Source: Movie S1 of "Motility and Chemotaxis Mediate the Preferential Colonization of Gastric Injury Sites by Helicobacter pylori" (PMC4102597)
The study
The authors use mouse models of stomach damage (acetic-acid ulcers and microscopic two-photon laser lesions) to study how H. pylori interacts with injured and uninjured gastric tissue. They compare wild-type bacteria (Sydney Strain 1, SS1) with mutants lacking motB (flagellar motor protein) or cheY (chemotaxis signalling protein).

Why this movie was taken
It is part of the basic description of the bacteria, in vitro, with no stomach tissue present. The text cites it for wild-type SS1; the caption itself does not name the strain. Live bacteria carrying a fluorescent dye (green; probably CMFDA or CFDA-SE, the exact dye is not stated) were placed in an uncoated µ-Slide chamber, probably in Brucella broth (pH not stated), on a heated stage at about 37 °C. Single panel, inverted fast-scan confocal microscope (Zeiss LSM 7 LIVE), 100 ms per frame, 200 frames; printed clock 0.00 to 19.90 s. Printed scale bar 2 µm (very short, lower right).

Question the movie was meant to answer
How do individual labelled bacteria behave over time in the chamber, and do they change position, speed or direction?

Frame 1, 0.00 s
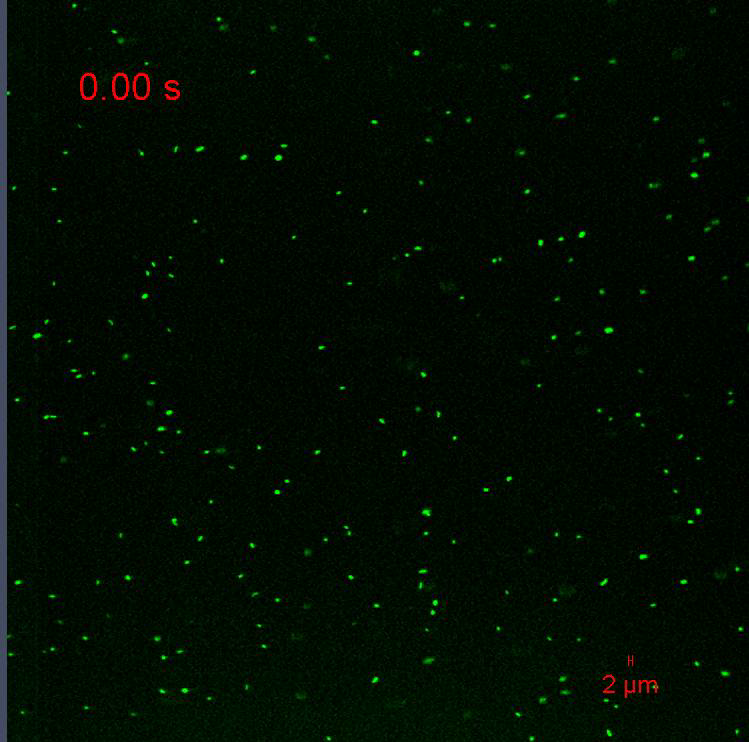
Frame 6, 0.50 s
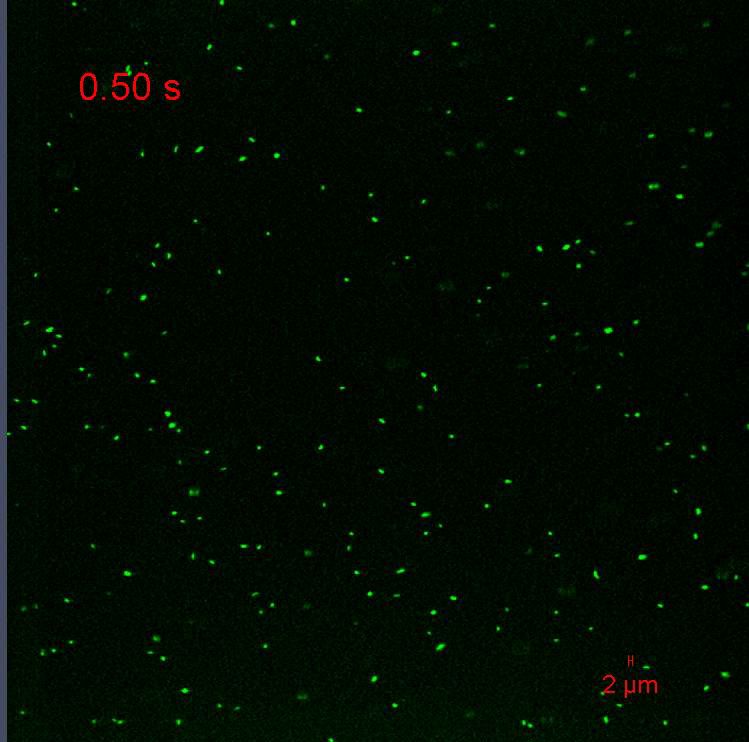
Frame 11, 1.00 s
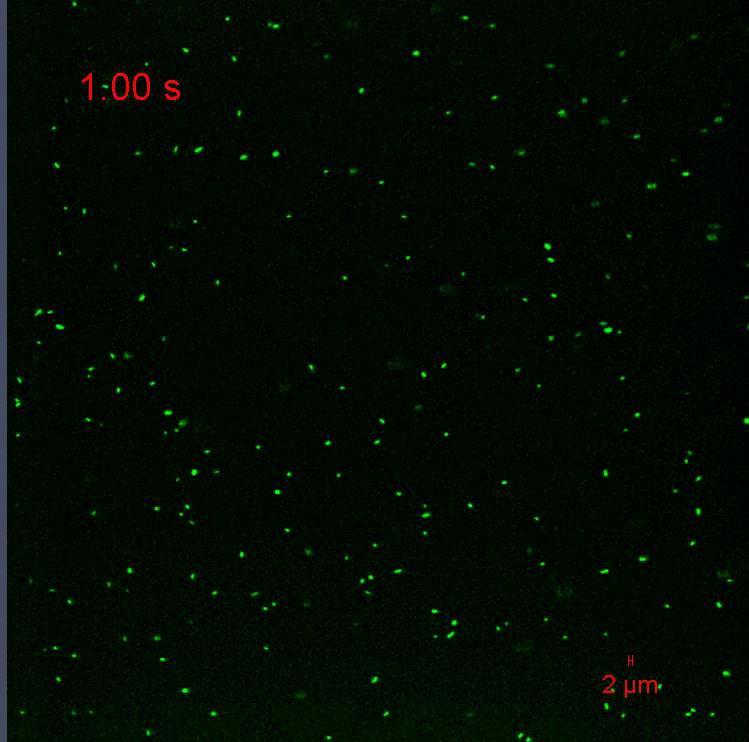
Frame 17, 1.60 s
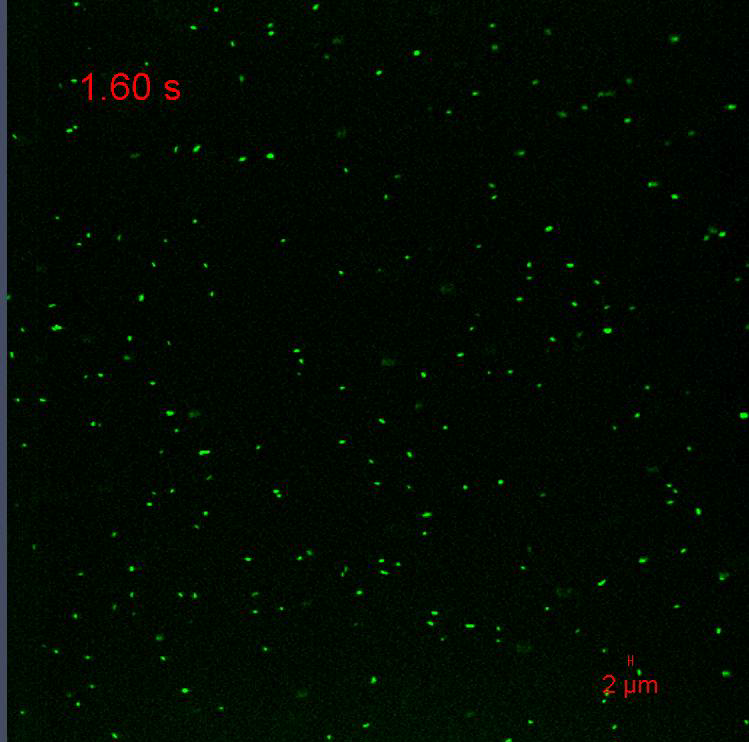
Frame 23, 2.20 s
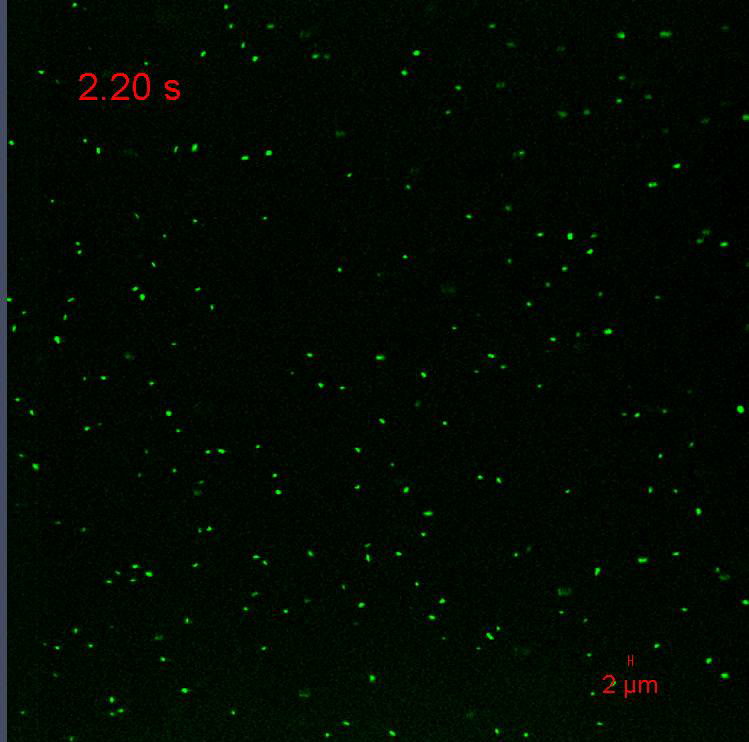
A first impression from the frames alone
One bright cell circles clockwise for the whole movie and seems to lose more than half its speed while its circle stays similar or slightly larger. Seen on the contact sheets: a bright rod can be followed from panel to panel through two clockwise circuits. The first takes roughly 6-7 s and the second about 13 s, each roughly 13-16 µm wide. Speed falls from about 7 µm/s early to about 3 µm/s late (rough, because the scale bar is tiny). Established: at low Reynolds number, drag-driven curvature depends on geometry and wall distance, not on motor speed. A fading motor should therefore slow the cell without straightening or tightening its path much, as seems to happen here. Inferred causes: lower proton-motive force, stator loss, light or dye damage, oxygen stress or growing wall friction. The earlier notes missed this because they used short windows.

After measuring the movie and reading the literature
One circling stomach bacterium slows, keeps circling
One bright Helicobacter (1 of 1 checked frame by frame) loses about two fifths of its speed over 20 seconds while still circling the same way on a similar or wider loop, but other long-tracked cells both slow and speed up, so the movie does not show that its motor is failing.

H. pylori near glass swims in circles, because wall drag turns the counter-rotating body and flagella. The question was whether one bright circling cell runs down over 20 s. The tests that would show a motor cause (dose, dye, proton-motive force, height) cannot be run on this file, so cause stays open.

The cell is real: one cell, followed in all 200 frames, with no swap seen at its two crossings. It circles clockwise on screen. Speed falls from 19.2 to about 12 px/s, a loss of 38-43%, not more than half. Most of the fall is at 5-9 s, then speed oscillates on a plateau. Circle fits give radii of 17, then 21 px; a turn-based measure gives 20, 32, 24 px and a straighter final stretch. So the path does not tighten, but it is not exactly constant, and turning falls more than speed. Drift is about 1 px/s or less and noise 0.5 px/s; the cell stays sharp and dims less than stationary cells (21% against 46%). The scale bar is only 4-6 px wide, so micrometre values are rough.

Neighbours under the same light are the best internal control, and they are mixed. Of 15 full-length mobile tracks, 11 slow and 3 accelerate at least 1.54-fold (median 0.86, p=0.25). Another inclusion rule gives 14 of 18 slowing (p=0.043), but it favours cells that stop. Over 7.5 s, 22 of 27 low-ambiguity tracks slow in the first window (p=0.0006), while from 9.5 s only 9 of 21 do (p=0.81). With strong bleaching, early slowing keeps light or dye damage alive (about 25%); its absence later and accelerating neighbours speak against a simple dose effect. A changed wall gap (about 20%) fits the widened path.

The source paper already reports frequent speed changes, with max/min near 2.8 in 4 s; this cell gives 1.5-2.05. It plots only 4 s, so the 20 s trend is not in it. The nearest paper, Antani and colleagues, shows H. pylori circling and mode-dependent speed near glass; unchanged sense makes a lasting mode switch unlikely. Light damage read through motor speed is known in E. coli, and curvature is known to depend on geometry and wall gap.

My reading: a genuine slowdown in one cell, most likely ordinary variability (about 50%). What is left as new is one long single-cell trace. Repeats at several laser powers, unlabelled, with height tracking, would decide.

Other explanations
1. Light/dye dose lowering proton-motive force or stator number (about 25%). For: 46% bleaching of stationary cells; early slowing in 22 of 27 (p=0.0006), 18 of 28 (0.89, p=0.027) and 17 of 24 (0.85, p=0.07) tracks over 7.5 s starting at 0.5, 3.5 and 6.5 s; PMC8076557 cites light damage read by E. coli motor speed. Against: gone in the window starting at 9.5 s (9 of 21 slow, 1.08, p=0.81); neighbours under the same light accelerate; no dose control; windows overlap and share cells. Newcomers at 28-41 versus residents at 13-16 px/s is confounded, because fast cells leave.
2. Lasting change in wall gap, friction or partial adhesion (about 20%). For: encounter stall, wider and straighter late path, turning falling more than speed. Against: no height data; the cell never sticks after 2 s.
3. Pusher-to-puller switch (under 3%): a lasting switch would reverse circling sense, which stays clockwise.
4. Tilt or focus only (under 2%): would need about 15 px/s vertical travel for 10 s, 50 µm or more, while staying sharp (inference).
5. Identity swap (under 2%). Drift or flow: excluded.

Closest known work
Nearest: PMC7834020 (opened): H. pylori circles near glass, with circling sense and speed set by flagellar rotation sense (about 1.6-fold). Same: near-surface circling and speed states. Left as new: one cell slowing about 40% over 20 s with unchanged sense.
PMC10058440 (opened): review noting temporal changes in H. pylori swimming speed; no such 20 s trend in passages read.
PMC6018794 (opened): widely varying H. pylori speeds in 9 s videos; no circle-radius analysis in passages read.
PMC8076557 (opened): motor speed proportional to ion motive force; cites light damage read by the E. coli motor. Different organism and assay.
PMC4438609 (opened): simulated E. coli circle curvature depends on body geometry, wall gap and slip; no fading motor.
PMC13078776 (opened): E. coli circles of about 10 µm radius; no slowing test.

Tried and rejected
Comparing first and last thirds of 78 tracks of 8 s or more gave 59 of 78 negative slopes and a median of 0.81, p=6e-7; not relied on, because it mixes in stopping or mislinked tracks and length selection favours cells that slow. Pooled mobile median 26.5 to 22.0 px/s is confounded by turnover and bleaching. Full-length results depend on inclusion: 11 of 15 slower, p=0.25, versus 14 of 18, p=0.043; both are reported. Crowding filter (second detection within 8 px) run on automatic tracks: with at most 3 such frames 10 of 13 slow, 2 speed up by 1.43-fold or more, p=0.048; only the target was checked by eye. Constant radius weakened by the turn-based measure. Checks failed or were empty. Searches on light damage and curvature found no H. pylori equivalent.

